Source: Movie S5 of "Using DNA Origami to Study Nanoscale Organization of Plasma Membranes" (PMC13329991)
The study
The authors build flat fluorescent DNA origami "pegboards" (about 60 x 60 x 6 nm) that attach to the plasma membrane of living cultured mouse embryonic fibroblasts through synthetic lipid anchors, and follow single pegboards to survey how the membrane is organised at the nanoscale.

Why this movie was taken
It illustrates the subtrack analysis, in which one long trajectory (more than 50 frames) is cut into short pieces and a diffusion coefficient D is calculated for each. The probe is the 72-handle pegboard (handles span 38.5 x 36 nm), labelled with streptavidin-ATTO594. Left panel: raw camera data, a small pixelated crop in which the bright spot is the fluorescent pegboard; frame number on top. Right panel: the trajectory drawn as it accumulates, each segment coloured by local D (colour bar from dark blue, below 0.005, to dark red, above 0.025 µm²/s). Frames are 20 ms apart; the printed clock runs from 0.020 to 9.260 s. Scale bar 100 nm (right panel). Cell outlines are not shown.

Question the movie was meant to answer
How does the mobility of a single pegboard behave over time and along its path on the membrane?

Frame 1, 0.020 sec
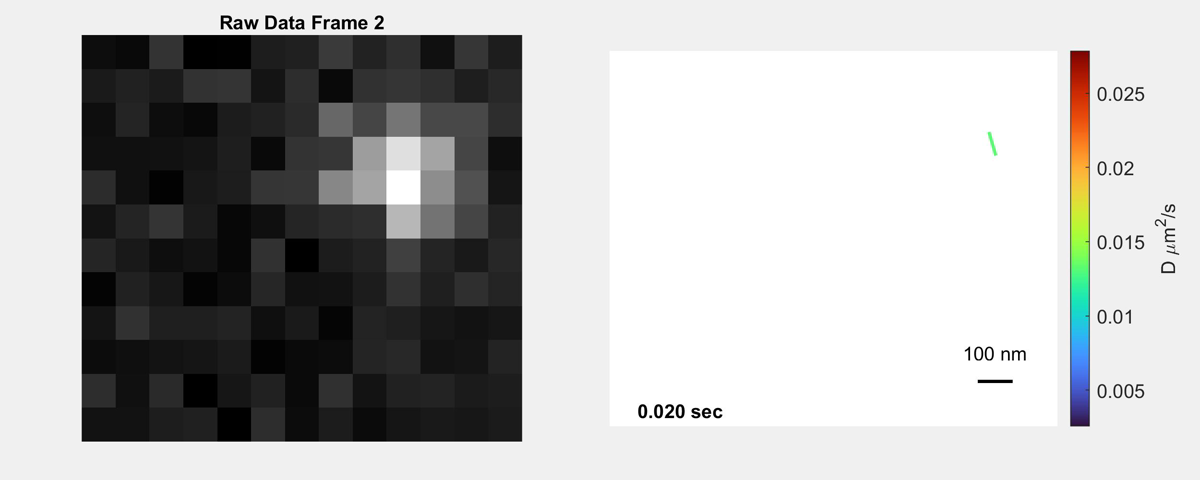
A single DNA origami pegboard is riding on the outer face of a living fibroblast's plasma membrane, held there by synthetic lipid anchors and reporting its position through streptavidin-ATTO594. Beneath it lies a crowded fluid bilayer of lipids and proteins, backed on the cytoplasmic side by cortical actin. In other work, actin-anchored transmembrane proteins act as pickets that hinder diffusion, and single lipids in cell membranes typically move at roughly 0.1 to 1 µm²/s. A plate about 60 nm wide, with many potential anchoring sites, should feel far more drag and probably meets obstacles that a single lipid slips past. The experiment asks whether its mobility stays constant or changes along its path, as it might if the pegboard crosses patches of differing crowding, confinement or transient attachment.

At present the pegboard is bound and moving slowly: its first displacement is about 60 nm in 20 ms, in a segment assigned D near 0.013 µm²/s, mid-scale here. Diffusion at that rate predicts a typical step of only about 33 nm, but one step is random and includes localization error, and D comes from a longer subtrack. The diffraction-blurred spot gives the pegboard's position, not its shape, so nothing yet shows confinement or a change in mobility.

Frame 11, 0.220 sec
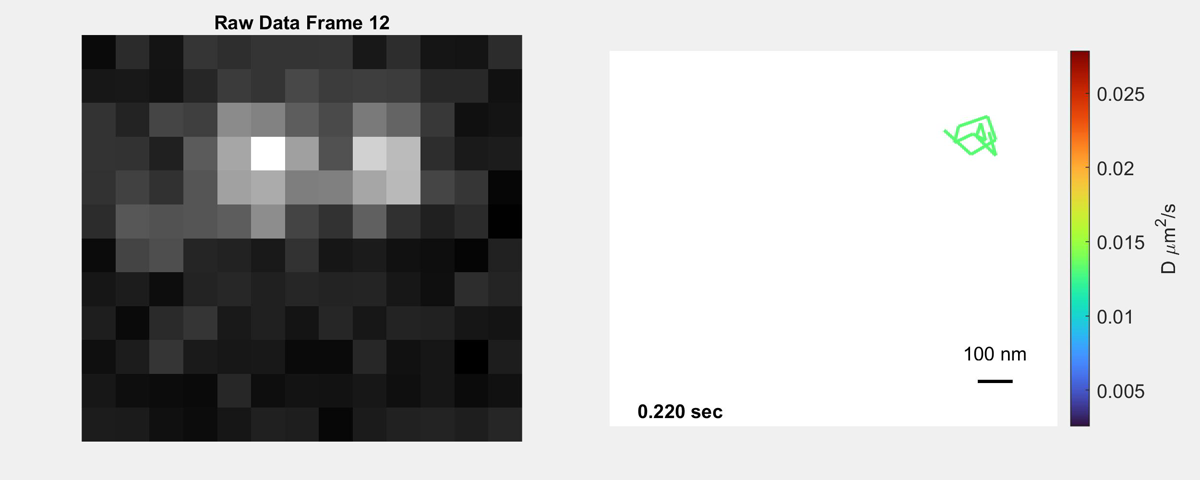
The pegboard is wandering locally, doubling back on itself instead of travelling in one direction, as expected of a membrane-bound plate jostled by thermal motion against the drag of its lipid anchors and crowded surroundings. Its path over 0.2 s crosses itself within about 150 nm. Free diffusion at the assigned D of about 0.013 µm²/s predicts a spread near 100 nm, so this compact tangle does not require a corral or picket fence. The unchanged D probably reflects one value for a whole subtrack, so it cannot show that mobility was constant within it.

A second emitter arrives fast. Diffuse light lies more than 1 µm away at 0.200 s, and by 0.220 s a compact spot sits about 600 nm from the pegboard. If these are the same particle, it moved roughly half a micrometre in 20 ms, far more than the tracked plate ever does, so it is probably a pegboard or free label in solution or only brushing the surface. The track stays with the original spot, but its last step, about 100 nm toward the newcomer, may be exaggerated by overlapping light. Nothing shows that the two interact.

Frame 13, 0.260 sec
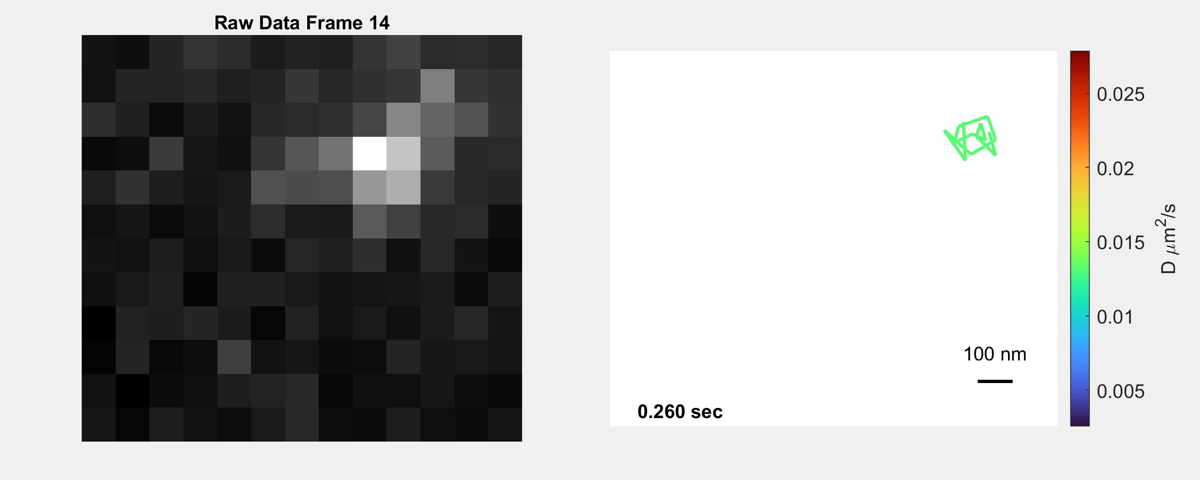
The tracked pegboard stays bound to the same patch of membrane while its neighbour proves short-lived. The second emitter dims, broadens and shifts by roughly 200 nm in one 20 ms frame, and by 0.260 s only a faint shoulder is left beside the pegboard. That fits a loosely attached or unbound particle passing through rather than a pegboard landing stably, though bleaching, blinking or merging with the pegboard's blur cannot be excluded.

The pegboard itself steps about 100 nm away and then nearly as far back, remaining within about 150 nm. At the assigned D near 0.013 µm²/s, typical steps should be about 33 nm, so repeated reversing jumps this large are hard to explain by diffusion alone. Localization error, worsened by the neighbour's light, probably contributes. Rapid rattling inside a small membrane compartment would look similar, so confinement remains possible but unproven.

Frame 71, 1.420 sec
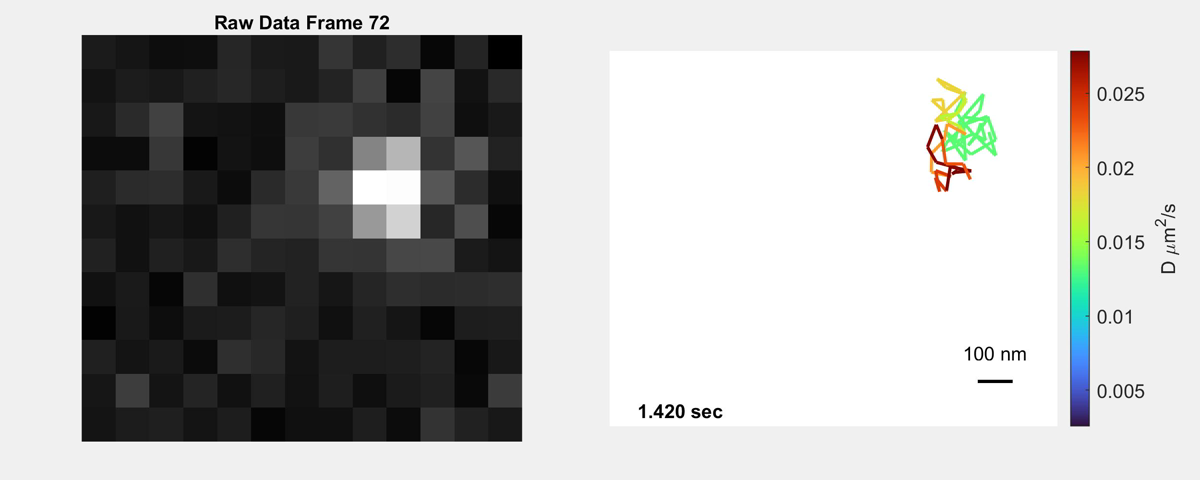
The pegboard has left its first patch and now ranges over roughly 200 by 330 nm of membrane. It shifts about 100 nm to one side, comes back past its starting tangle, then explores the opposite side. This weakens the idea of a lasting 150 nm corral, though a temporary one that it escaped remains possible. Free diffusion at these rates would spread it about 300 nm in this time, so no barrier is required.

Its local D rises unevenly from about 0.013 to 0.018 at 0.58 s, 0.021 at 0.98 s and nearly 0.028 µm²/s from 1.18 s, then eases to 0.023 by 1.38 s. Its 20 ms steps do not lengthen with it: they are about 50 nm (root mean square) here against 60 to 70 nm in the first half second. What changes is that successive steps now carry it somewhere instead of cancelling. D changes only every 100 ms and behaves like an average over about 1 s, so it cannot map slow and fast patches finely, and a twofold difference can arise by chance. Other light appears about 1.5 µm away at 0.620 to 0.660 s, with no sign of contact.

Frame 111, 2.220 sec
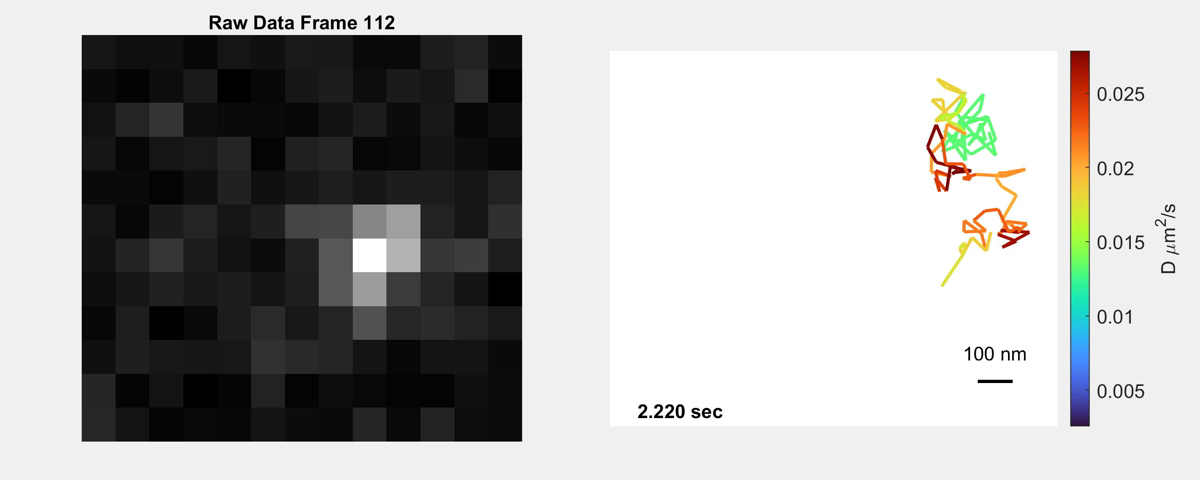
The pegboard has left its original patch and is exploring new membrane, with no sign of a lasting fence. It slides about 150 nm sideways, turns away from the starting tangle, pauses in a small cluster, doubles back and moves farther off. Its net shift is roughly 320 nm in 0.8 s, close to the 250 nm or so expected from free diffusion at D near 0.02 µm²/s. Random motion, not directed transport, is therefore enough. Hopping between leaky actin-picket compartments could also produce clusters joined by longer runs.

Local D goes from about 0.021 to 0.027 near 1.8 s, then falls back to about 0.018 µm²/s. The fastest-rated segments themselves cover only about 80 nm, because D is averaged over roughly the surrounding second and reflects ground gained before and after them. Individual steps stay near 50 nm, as before. The last step, about 120 nm, is among the longest so far, and the fluorescent spot moves with it by about 110 nm, so most of it is probably real. One long step does not show an escape from a compartment.

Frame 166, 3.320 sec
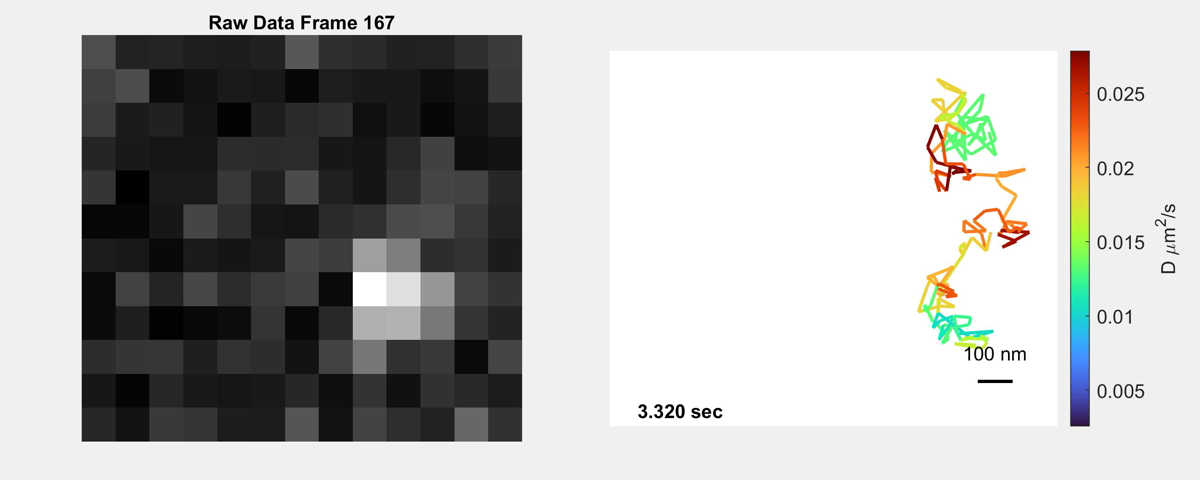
The pegboard moves onto fresh membrane and then its local D falls without its being trapped. After a brief rise to about 0.023 µm²/s near 2.6 s, D drops to about 0.013 by 2.68 s and 0.011 from 2.9 to 3.06 s, then recovers to about 0.017 by 3.28 s. This is the lowest value so far, yet between 2.68 and 3.28 s the pegboard still drifts a net 220 nm or so, against roughly 175 nm expected from free diffusion at that D. Neither a fixed tether nor a tight corral is needed.

Its 20 ms steps stay near 50 nm through the slow phase, no shorter than before. A rise in drag from more engaged anchors or protein contacts should shorten them, although localization error hides part of such a change. More reversals, from brief obstruction or plain chance, fit at least as well, since one-second estimates of an unchanging D can vary this much. The same averaging means that overlap of slow and fast segments says little about whether this patch is slow.

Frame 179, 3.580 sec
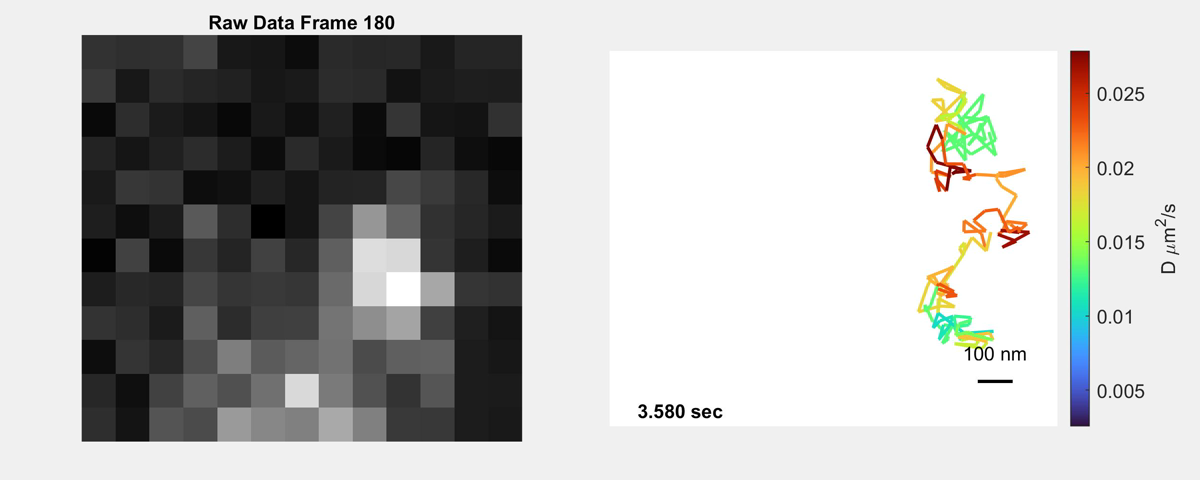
The pegboard's partial recovery does not last, and it stays on the membrane where D fell. Local D climbs from about 0.017 to 0.019 µm²/s around 3.4 s, then drops to 0.014 at 3.48 s and 0.013 by 3.58 s. Fluctuations of this size are expected from short subtracks of a particle whose mobility is constant, so neither a lipid anchor letting go nor a new contact can be inferred.

The movement gains little ground. The pegboard shuttles back and forth across roughly 70 to 100 nm, whereas free diffusion at this D would typically carry it about 130 nm in 0.26 s. That difference is too small and brief to show a corral.

Stray light surrounds the pegboard's spot on one side at 3.560 s, and at 3.580 s a broad patch lies some 800 nm away on another side. Its breadth suggests a label or pegboard moving or out of focus in solution, with no evidence of contact.

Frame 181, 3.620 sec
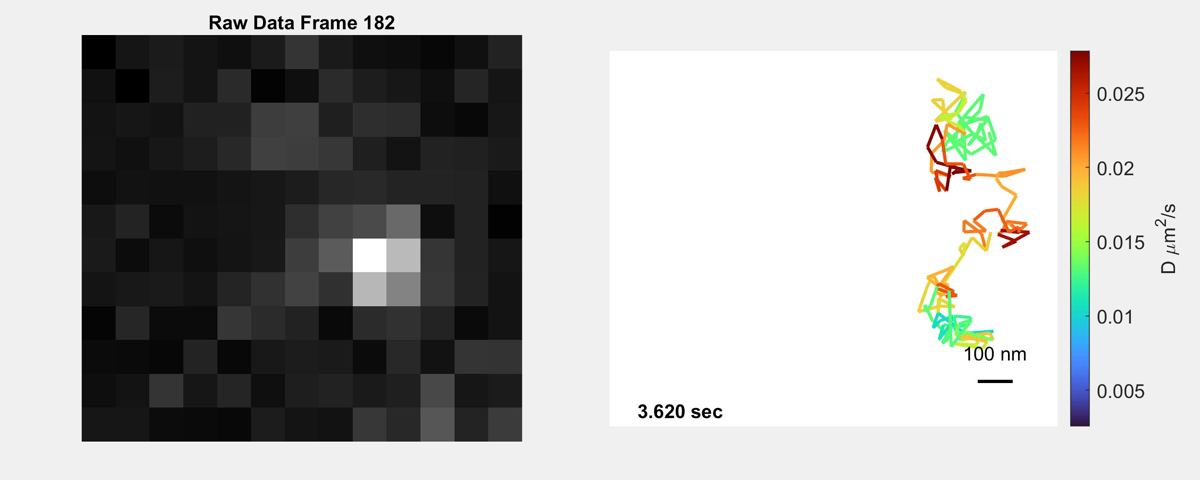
The tracked pegboard outlasts another brief visitor and stays on the membrane it has been working over. The visitor shifts about 350 to 400 nm toward the pegboard in one 20 ms frame, becomes more compact at about 550 nm from it, and is gone by 3.620 s. A step that large is far beyond anything the anchored pegboard makes, so a particle or label passing in solution, perhaps brushing the cell surface, remains the likeliest reading. Bleaching could also explain its loss, and nothing shows that it bound the pegboard.

The pegboard's newest step is about 170 nm, the longest drawn so far, back toward membrane it crossed earlier, while local D remains near 0.013 µm²/s, which predicts steps near 32 nm. The fluorescent spot's own position just before lies about 110 nm from where the track put it, the track being displaced toward the visitor, and the spot then moves only about 50 nm. The visitor's light therefore probably pulled the preceding position toward it and exaggerated the return, so no hop between compartments is established.

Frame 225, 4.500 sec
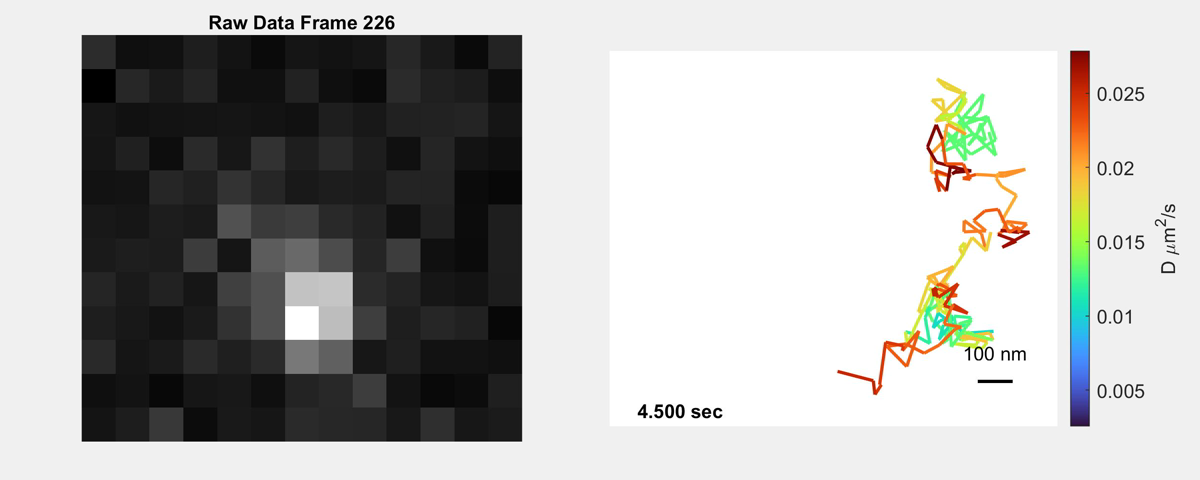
The pegboard sets off on a long run and leaves the membrane where its local D had been low. D is about 0.012 µm²/s at 3.760 s, 0.017 from 3.780 s, 0.025 by 3.980 s and between 0.022 and 0.026 thereafter. The first high-D segments lie over the old patch itself, but each D averages roughly the surrounding second, so they already include the coming departure. They therefore do not show that drag fell before the pegboard left. Its steps are only slightly longer than before, about 60 nm against 50 nm, so the rise comes mainly from steps adding up in one direction.

From 4.200 to 4.500 s it loops once, then covers about 390 nm of new membrane, and the fluorescent spot shifts with it. Free diffusion at this D predicts about 170 nm, so this is an unusually long run, though chosen in hindsight. Over the whole 0.88 s, about 400 nm against 270 nm is unremarkable. Actin or membrane flow is probably too slow to carry it. Release from a leaky compartment would fit, but no boundary is visible.

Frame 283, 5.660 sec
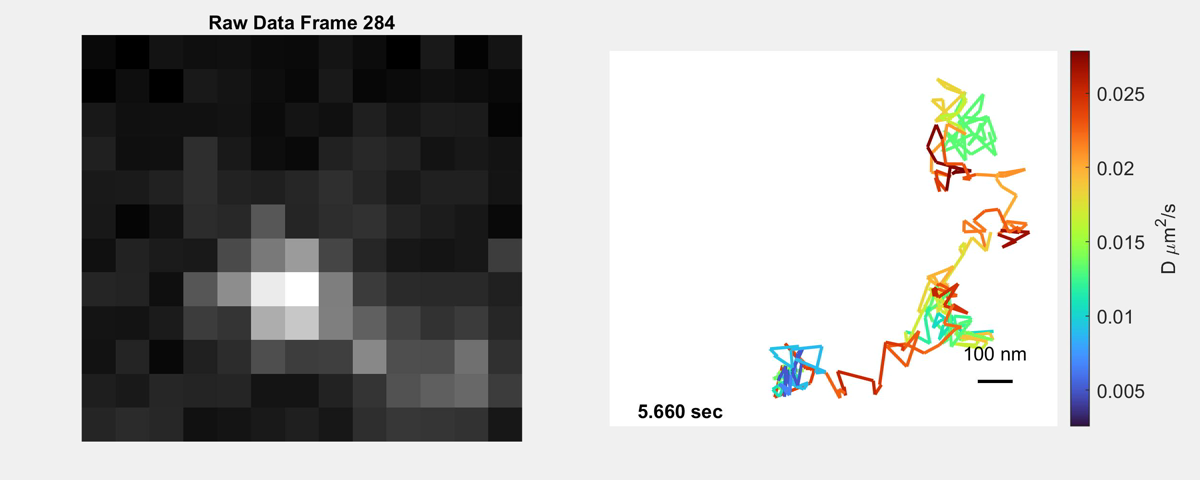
The pegboard's run ends and it settles into a compact patch, where local D reaches its lowest value yet. D is still about 0.024 µm²/s at 4.700 s, then about 0.015 at 4.780 s, 0.011 at 5.0 s and 0.005 from 5.180 s, staying at 0.005 to 0.007 until about 5.46 s. The fall is gradual partly because each D averages about a second. A dip this low can occur by chance in a track of constant mobility this long, perhaps in one of three to ten, so it is suggestive rather than conclusive.

From about 4.9 to 5.3 s the pegboard stays within about 80 by 110 nm, where its previous mobility would have spread it about 200 nm. Yet its 20 ms steps remain near 54 nm, as large as during the fast run. They reverse instead of adding up, which points to rattling in a small space or on a flexible tether, plus localization error, more than to a pegboard uniformly dragged. A temporary actin-picket corral or sticky contact could do this.

By 5.660 s D is about 0.009, the pegboard is edging out of the patch, and a sideways step of nearly 90 nm is shared by the fluorescent spot. Diffuse light about 700 nm away may bias it, so release is not established.

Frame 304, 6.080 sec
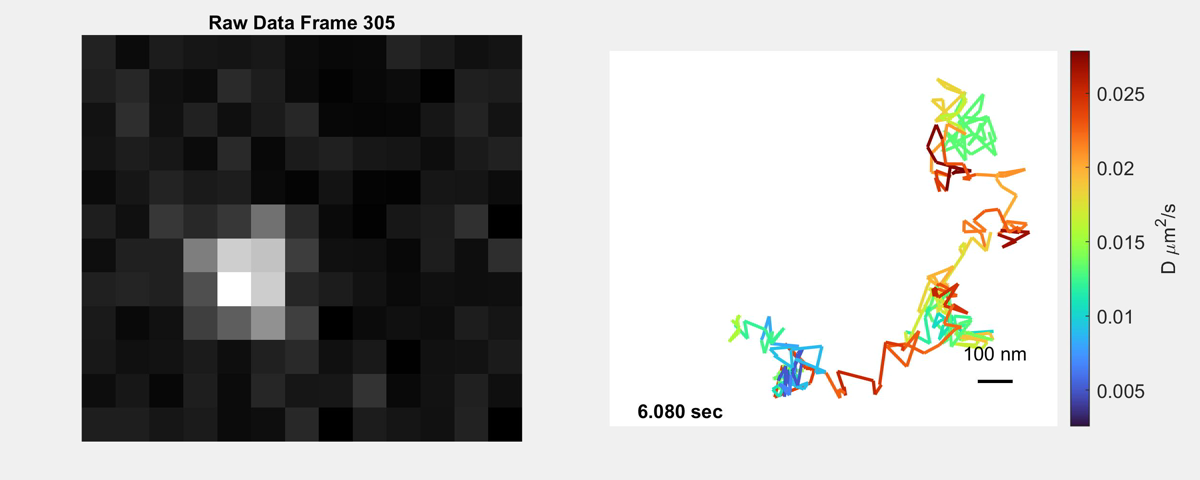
The pegboard gets away from its slowest patch and onto new membrane. The sideways excursion at 5.660 s reverses in the very next frame, when the stray light is also gone, so it was not the escape. The real departure begins at 5.720 s, when the pegboard steps about 85 nm outward in another direction and does not return. By 6.080 s it is roughly 240 nm from the centre of the slow tangle. Free diffusion at the intermediate D would carry it about 140 nm in this time from near the patch edge, so no push or flow is needed.

Its local D climbs from about 0.008 µm²/s at 5.7 s to 0.012 from 5.78 s and about 0.016 by 6.0 s. Because each value averages roughly a second, the gradual climb is what even a sudden exit would produce, and it cannot say whether mobility returned before or after departure. Steps stay near 54 nm before and after. Escape from a small, leaky corral or sticky spot, or release from a flexible tether, would all fit, and the twofold rise could partly be noise.

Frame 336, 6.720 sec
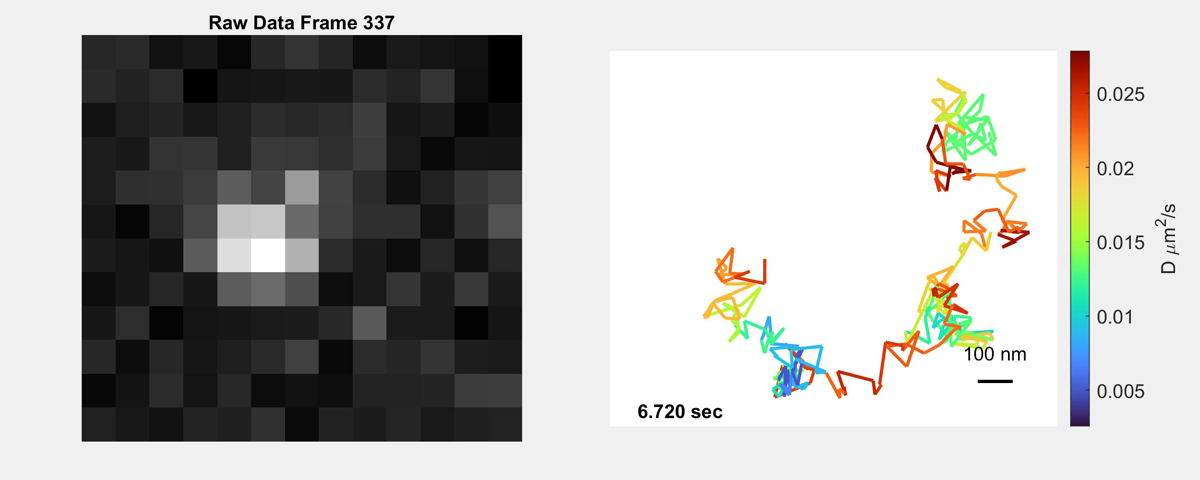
The pegboard ranges freely again and keeps exploring new membrane away from the patch that held it. Its local D climbs from about 0.015 µm²/s at 6.080 s to 0.020 by 6.3 to 6.5 s and about 0.024 by 6.720 s, matching the value before it entered that patch. The slowing was therefore reversible, which argues against lasting damage to the pegboard or permanent immobilization by a membrane protein.

It wanders through roughly 180 by 210 nm, with reversals, and shifts about 200 nm overall. Free diffusion at D near 0.02 predicts about 230 nm, so neither a fence nor directed transport is needed here.

D has now risen for more than a second since its minimum, and the pegboard has not returned to the slow patch. About a second of that climb is what averaging would make of an abrupt exit, so it is no evidence that anchors or protein contacts let go one by one. Passage into less obstructed membrane and chance variation remain possible too.

